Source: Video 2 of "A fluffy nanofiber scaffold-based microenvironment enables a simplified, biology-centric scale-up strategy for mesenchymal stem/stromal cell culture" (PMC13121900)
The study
The authors grow human adipose tissue-derived mesenchymal stem/stromal cells in suspension with fibrillated nanofiber scaffolds of chitosan and vitronectin-coated chitin, to design cultures that can be scaled up.

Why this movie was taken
It compares cells on each scaffold in static culture (no stirring) in low-attachment dishes. Cells are green (CellTracker Green, labelled "Live cell"); labelled scaffold is red (California Red). Three panels: left, chitosan only (chitosan red); middle, chitin only (chitin red); right, chitosan/chitin 80:20, where only chitin is red and the chitosan is unlabelled. Laser scanning microscope, one image every 30 min; culture lasted 48 h. Scale bars 100 µm. Elapsed hours are printed in each panel; the first and last usable frames both read 0.0 h, so the file may repeat or restart: follow the printed clock.

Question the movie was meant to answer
How do the cells and the scaffold pieces behave over time with each scaffold composition, and do the three conditions differ?

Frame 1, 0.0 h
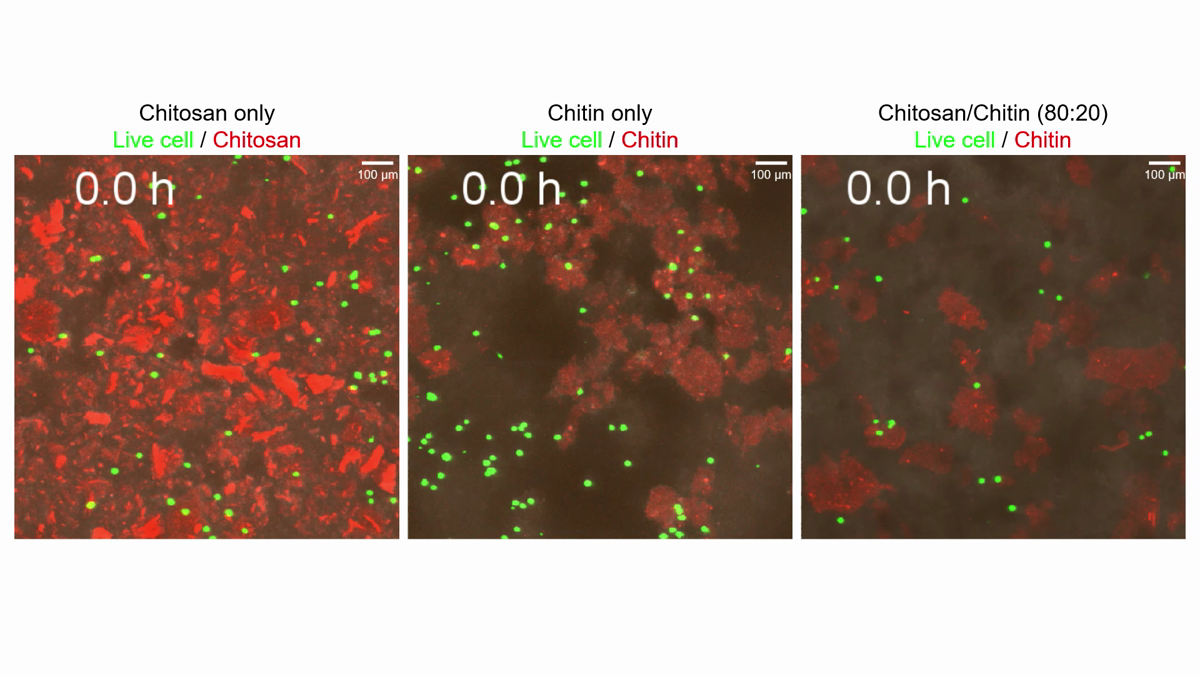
The stromal cells have just been seeded and are still round and unspread, with little sign yet that they have anchored. Adipose-derived stromal cells normally need anchorage: integrins grip a matrix, actomyosin pulls on it, and the resulting signals support spreading, survival and division. The low-attachment dish largely denies them a floor, leaving the fibres and each other. Vitronectin on the chitin carries an RGD motif that integrins such as αvβ5 recognise. Chitosan has no such motif, but its positive charge can hold the negatively charged cell surface. The experiment asks which support engages the cells, and whether their pulling then gathers the loose scaffold.

At 0.0 h, CellTracker, a dye that live cells trap in their cytoplasm, shows compact bodies about 20 µm across, mostly single or in small groups, in all three conditions. Chitosan lies as densely scattered flakes and fragments. Chitin forms looser flocs with wide gaps, and many cells sit in a gap with no labelled fibre beside them. In the mixture, the chitin pieces are separate, and the grey haze between them is probably unlabelled chitosan, so cells there may not be scaffold-free. Cells overlying chitin may simply have settled there; overlap does not prove adhesion. Cell numbers in view also differ at the start.

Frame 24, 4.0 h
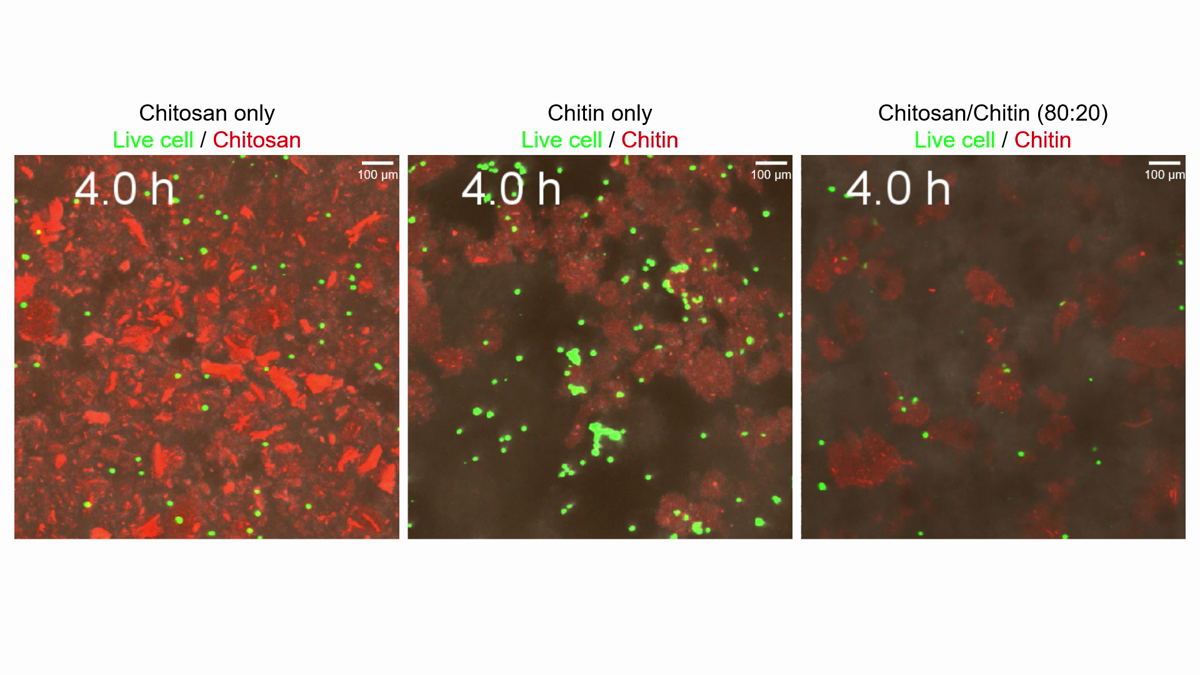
In the chitin-only culture, unanchored stromal cells are meeting and sticking to one another. Rounded cells shift in groups through the gap while neighbouring flocs barely move, probably carried by fluid because the displacements are too fast for crawling. Small clumps appear by 2 h, and by 4 h a branched aggregate roughly 100 µm long sits in the gap, with others beside and over chitin. N-cadherin and cadherin-11 commonly join such cells, so cell-cell contact is probably substituting for matrix; the dense local seeding also favours collisions.

On chitosan, cells stay mostly single. The flakes hold position while many cells do not, so firm attachment is not yet evident. In the mixture, chitin pieces shift together in one direction, which is bed or stage drift rather than cell-driven contraction. A small group keeps its place on one piece throughout, consistent with attachment. The absence of clear spreading or scaffold gathering suggests that traction is still weak.

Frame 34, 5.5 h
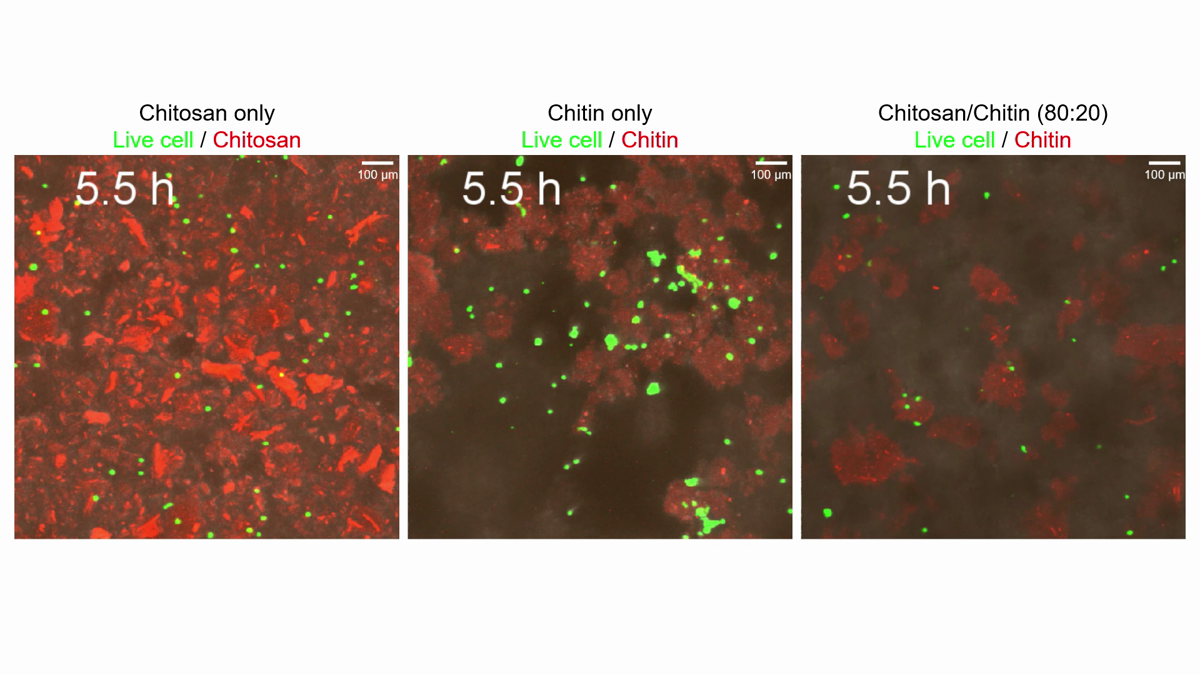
In the chitin-only culture, loose strings of stromal cells are pulling together into compact clumps. The branched aggregate in the gap gathers into a denser mass by 5.0 h, and its individual cell outlines become harder to see. Maturing cadherin contacts and cortical actomyosin tension would do this, rounding the clump and reducing its free surface; fresh collisions probably add cells too. By 5.5 h that mass has left its place in the gap, while a large clump sits at the lower chitin floc. Whether it is the same one cannot be followed across 30 min. Its drift of roughly 100 µm between 4.0 and 5.0 h fits a clump not yet anchored to chitin.

On chitosan, many single cells now keep their places among the flakes, so they are probably being retained by charge or trapping. They remain round, which argues against integrin-driven spreading. In the mixture, the small group stays with its chitin piece and gains a member: from 4.5 h another cell, probably one that lay beside the piece at 4.0 h, sits on it and stays. This fits capture by vitronectin-coated chitin of a cell that drifts into reach. No scaffold gathering is visible yet.

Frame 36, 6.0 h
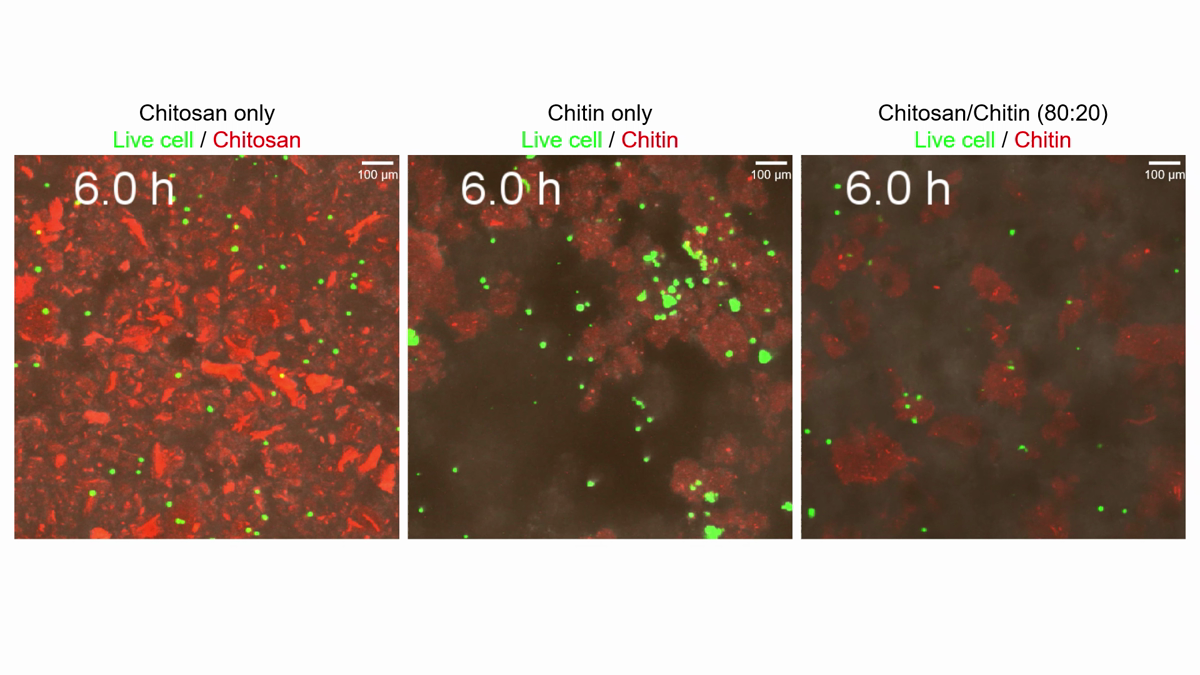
In the chitin-only culture, a shift of the chitin bed now tests which stromal cells are held by it. The flocs move together by about 70 µm with their spacing nearly unchanged, so this is bed or field drift, not cell-driven contraction. The elongated string of cells on the upper floc travels with the chitin, which suggests integrin grip on vitronectin or simple entanglement. Other contacts fail this test: a short string over the tip of a floc ends up probably out in the gap, and the largest clump at the lower floc is now separated from the cells remaining on it. Cells in the gap appear displaced by 150–250 µm, best explained by fluid. More cells also cluster over the upper floc, many still distinct, so the cluster has probably gathered by delivery and collision without yet compacting.

On chitosan, most cells remain round and in place; in the mixture, the small group stays with its chitin piece.

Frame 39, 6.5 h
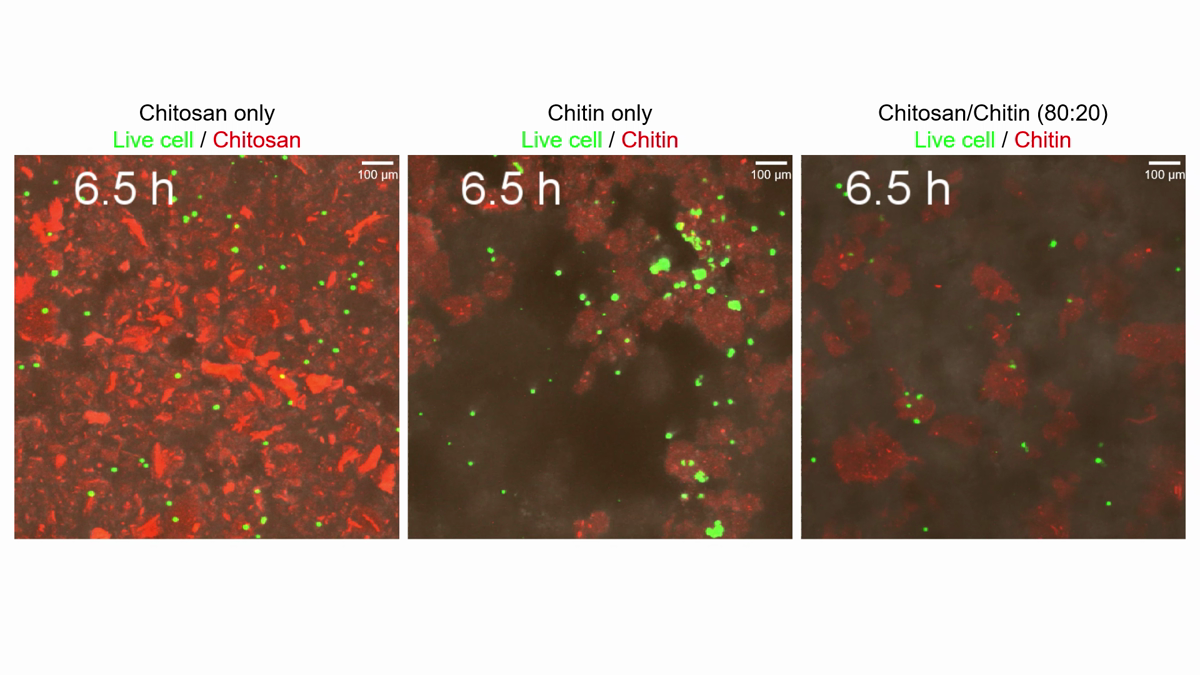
In the chitin-only culture, the loose stromal cells over the upper floc are probably joining into multicellular clumps. The many separate cells there at 6.0 h give way to two smooth masses, the larger about 65 µm across, with fewer distinct neighbours. Cadherin contacts drawn tight by cortical actomyosin could do this. Ready-made clumps drifting in from nearby would look similar, and the 30-min gap cannot exclude that.

The chitin bed shifts again by about 60–70 µm, repeating the retention test. The string on the upper floc and the small group on the lower one travel with their flocs, strengthening the case for attachment or entanglement. The large clump beyond the lower floc does not follow the bed, if it is the same clump.

In the mixture, the group on its chitin piece stays while several cells over the haze relocate, so any chitosan there is not holding them firmly. On chitosan, most cells remain round and in place. No condition yet shows cell-driven scaffold gathering.

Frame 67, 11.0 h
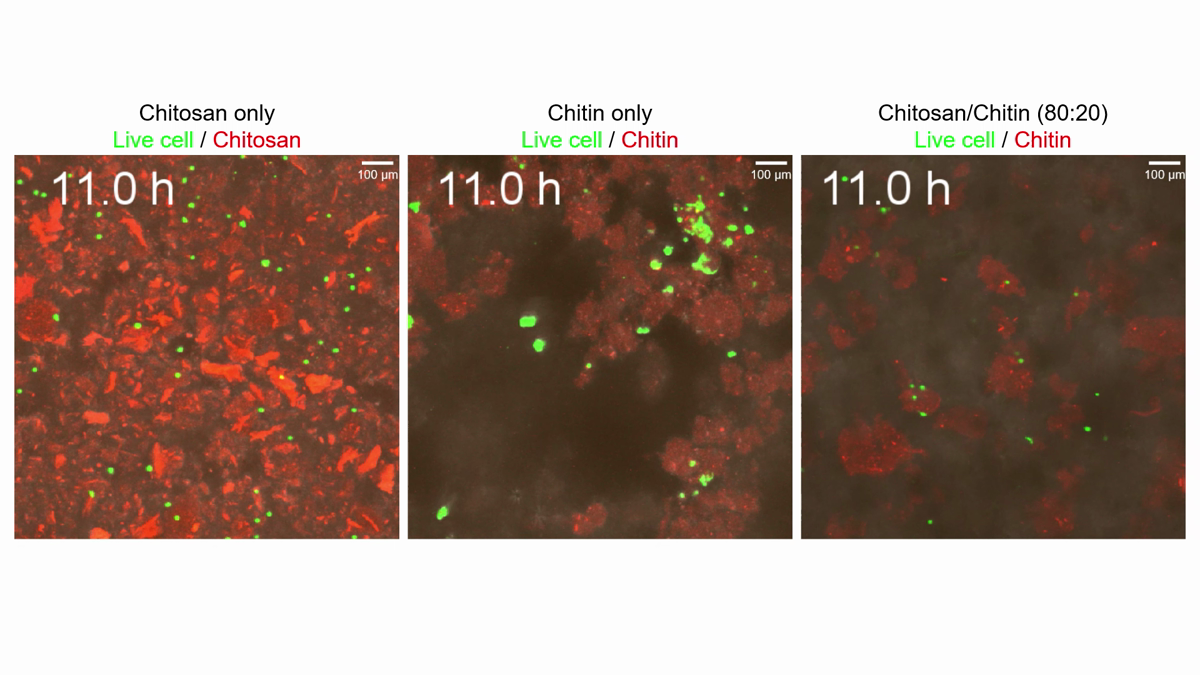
In the chitin-only culture, the stromal cells are sorting into two states: clumps retained on chitin and clumps drifting free. Between 8 and 11 h, separate cells over the upper floc give way to a connected, branched cluster about 200 µm long. The flocs now barely shift, and this cluster stays with them. Its ragged, partly curved outline contrasts with the smooth clumps in the gap, probably because integrin grip on vitronectin resists the rounding that cadherin contacts and cortical tension otherwise produce. Cells wrapping around fibres or incomplete fusion could look similar.

In the gap, scattered single cells largely give way to a few compact clumps about 35–50 µm across. They change place between frames, so they remain unanchored; collision and merging fit, although some cells may have left the field.

On chitosan, cells remain round and mostly single, consistent with retention limiting encounters. In the mixture, the small group still holds its chitin piece without enlarging. Sparse seeding may contribute, and no condition yet clearly gathers its scaffold.

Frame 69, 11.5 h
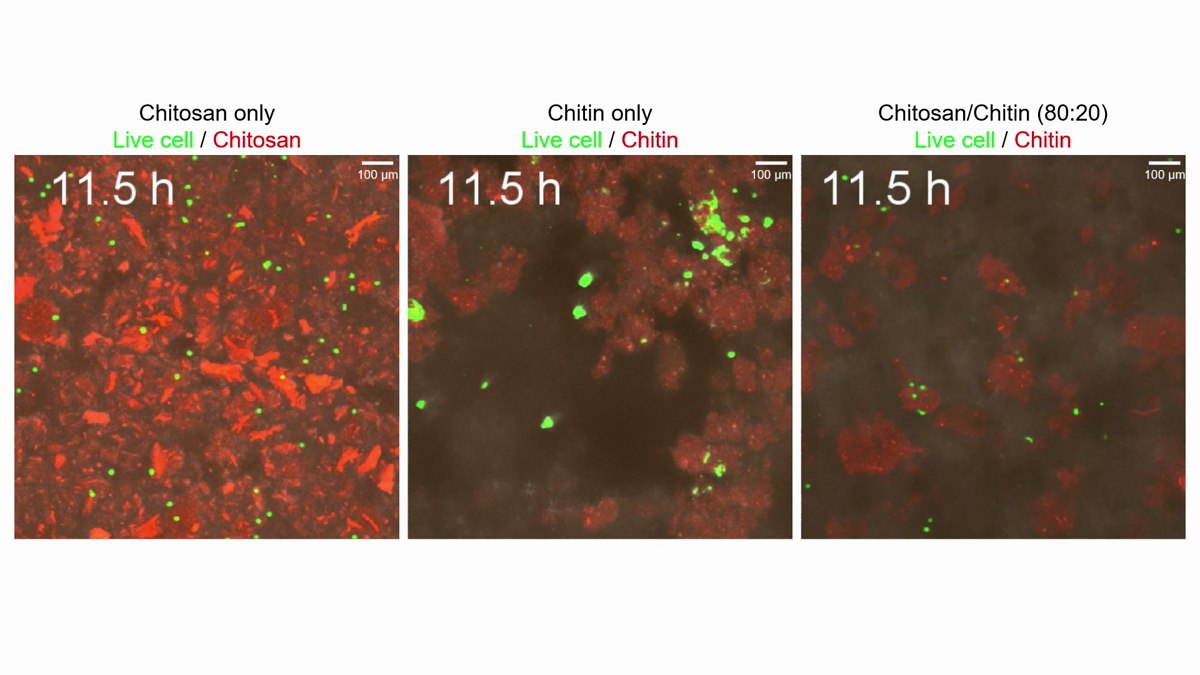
In the chitin-only culture, the split between held and free stromal cells passes another test. The chitin bed shifts about 40 µm with its spacing kept, and the branched cluster on the upper floc travels with it, as does the small group on the lower floc. Chitin signal lies between the cluster's arms, and its lower hook keeps its curve, consistent with cells gripping or wrapping around fibres, though trapping would look similar.

The gap clumps behave differently. A pair, if the same one, moves roughly 200 µm while staying side by side, far faster than these cells crawl, so fluid probably carries it. The two clumps do not fuse despite lying near each other, so proximity alone is not enough. Rounded clumps beside the branched cluster also rearrange beyond the bed shift, so overlying chitin has not secured them all.

Chitosan cells stay round and mostly single; the mixture's small group holds its chitin piece. Neither shows scaffold gathering.

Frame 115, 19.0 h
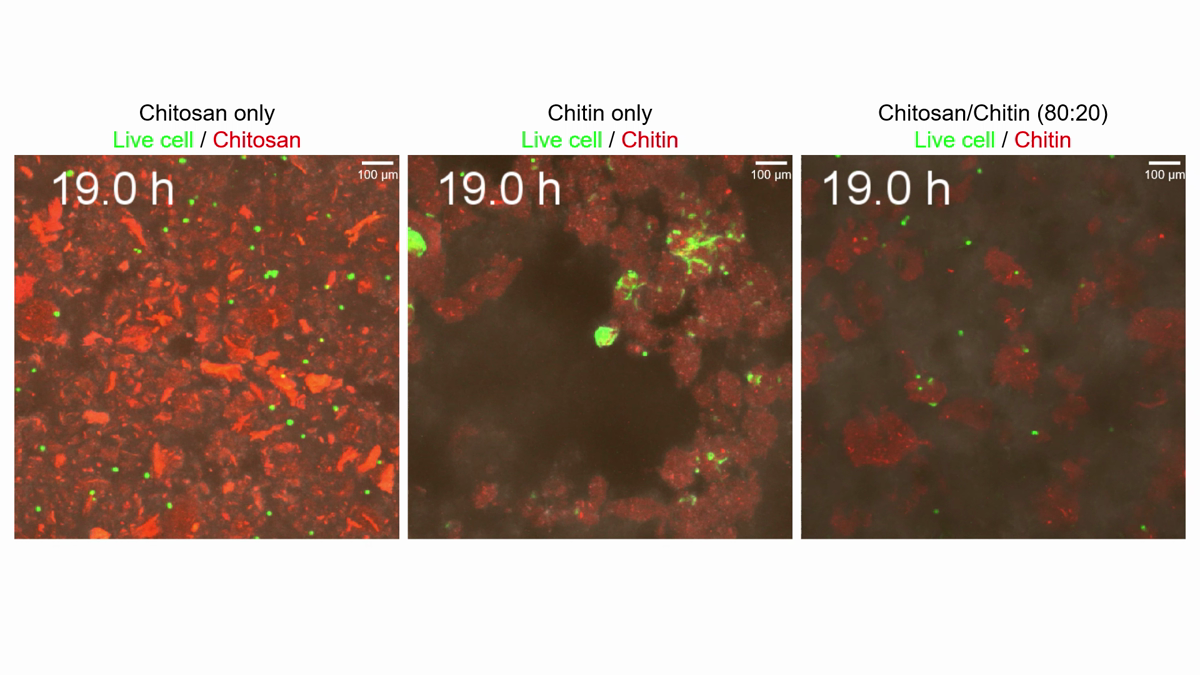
The stromal cells on vitronectin-coated chitin are now spreading, which earlier frames had not clearly shown. Between 14 and 19 h the upper cluster changes from lumpy masses to thin arms radiating through the chitin, as expected when integrin adhesions support actin-driven protrusion. Passive entanglement alone would not readily extend new arms.

Two clumps reach the floc edge by 14 h, appear joined at 15 h, then open into a network with chitin between the strands. Matrix contact is probably overcoming the cell-cell tension that kept them compact. Another clump, about 70 µm across, lies at the floc tip by 16.5 h and stays rounded. It then moves gradually about 80 µm toward the network, with the adjacent chitin edge apparently moving too, while flocs across the gap barely shift. This slow, local approach may be the first traction-driven gathering, though crawling or local settling could contribute.

In the mixture, chitin selectively holds cells: about 94% of cell signals on or beside its pieces keep their place over each 30 min, against roughly 58% over the haze. The small group does not enlarge, but the cell at its piece's lower edge flattens into a crescent about 25 µm long, an early sign of spreading. Cells on chitosan remain round and mostly single.

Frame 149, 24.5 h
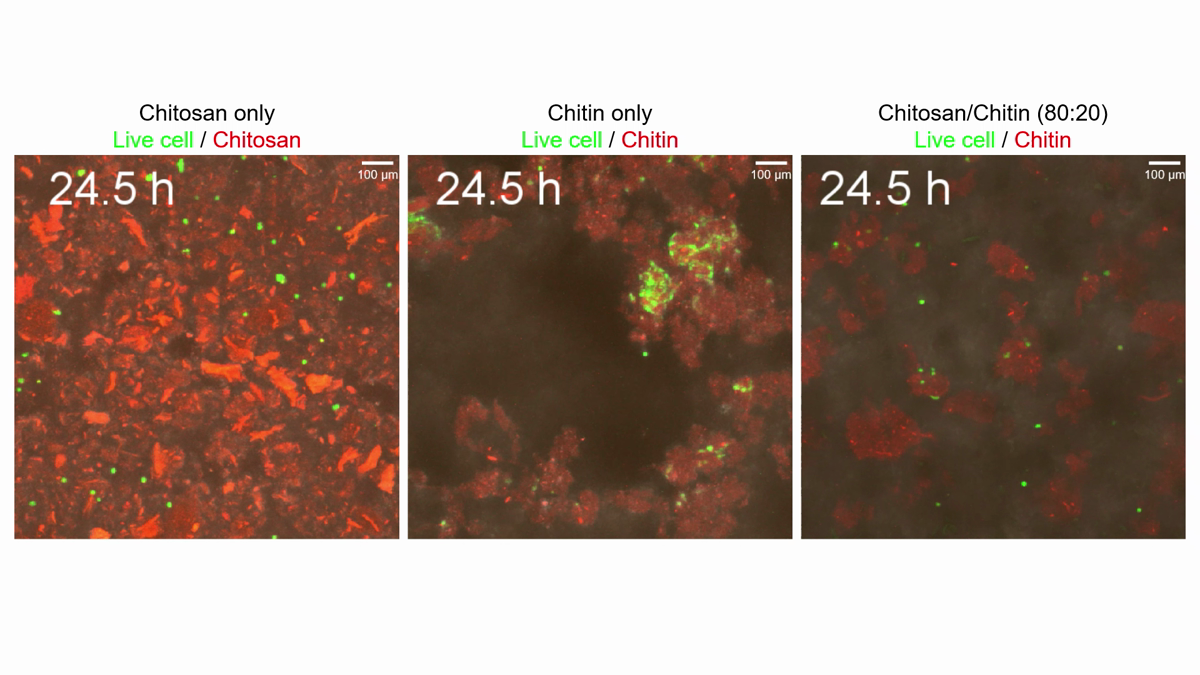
The stromal cells on vitronectin-coated chitin are now probably gathering it, not just gripping it. The clump at the floc tip approaches the network, joins it by 21.5 h, then opens into strands with chitin between them, again suggesting that matrix grip overcomes cell-cell tension. The joined mass then draws roughly 75–80 µm nearer the upper cluster by 24.5 h. Because both masses ride on chitin, drift shared by the whole bed would not close the distance between them.

The upper cluster's radiating arms fold into a denser basket around chitin, as expected if actomyosin pulls fibres inward through integrin adhesions. Another clump at the field edge also opens, and an elongated floc moves over 100 µm toward it in several steps. This strengthens the earlier suggestion of traction, although settling or tilting could contribute. The floc emerging across the gap is probably entering focus.

Chitosan cells remain round and mostly single. In the mixture, the small group holds its piece, with one cell still stretched along the edge, while other cells relocate, without clear gathering.

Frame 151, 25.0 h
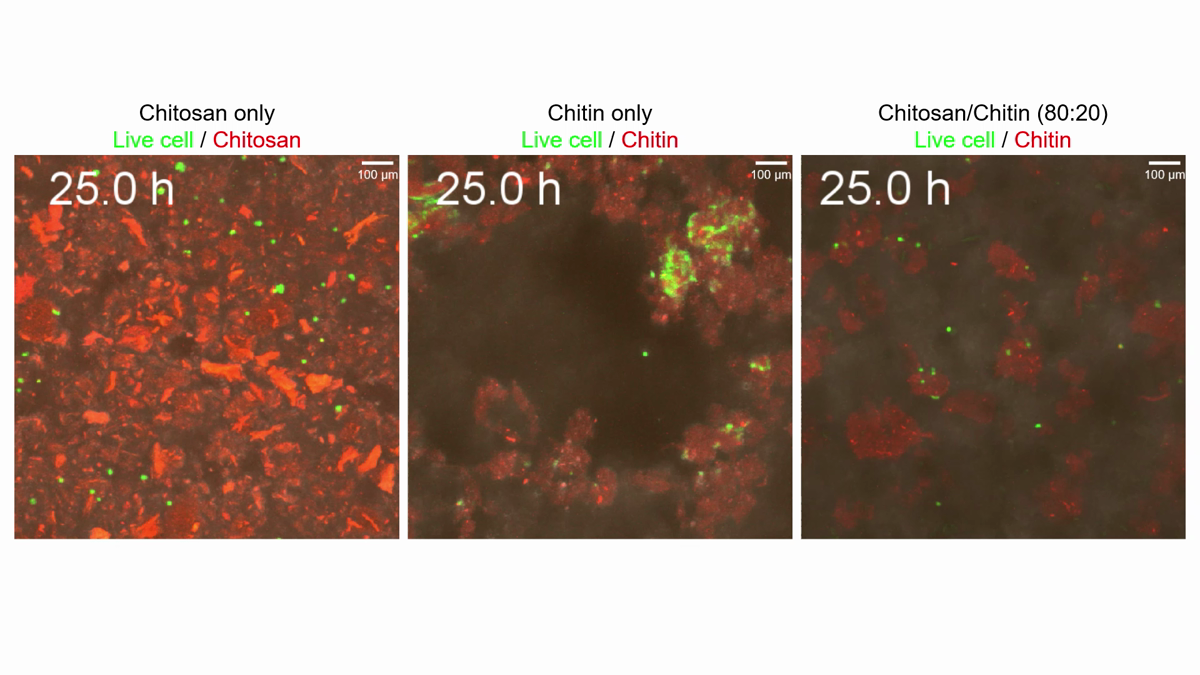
The stromal cells on vitronectin-coated chitin are now moving as part of the scaffold. The whole chitin bed shifts about 85 µm with its spacing largely kept. Both upper cell-chitin masses and the cells on the lower flocs travel with it, and the upper masses keep their basket-like form. Cells that have spread through fibres should be carried this way, probably by integrin adhesions as well as entanglement. The two upper masses come only marginally closer, so new gathering is not clear within the field. The abrupt, uniform shift could be bulk sliding or fluid motion, or a pull from a part of the bed outside the view.

The lone round cell in the gap stays put while the bed moves past it, so it is probably resting on the dish, and the shift is a movement of the bed and not of the stage. The shift also exposes more of the clump at the field edge, with cells stretched in long strands.

In the mixture, the small group keeps its chitin piece while unheld cells relocate or disappear from view. Chitosan cells remain round and mostly single.

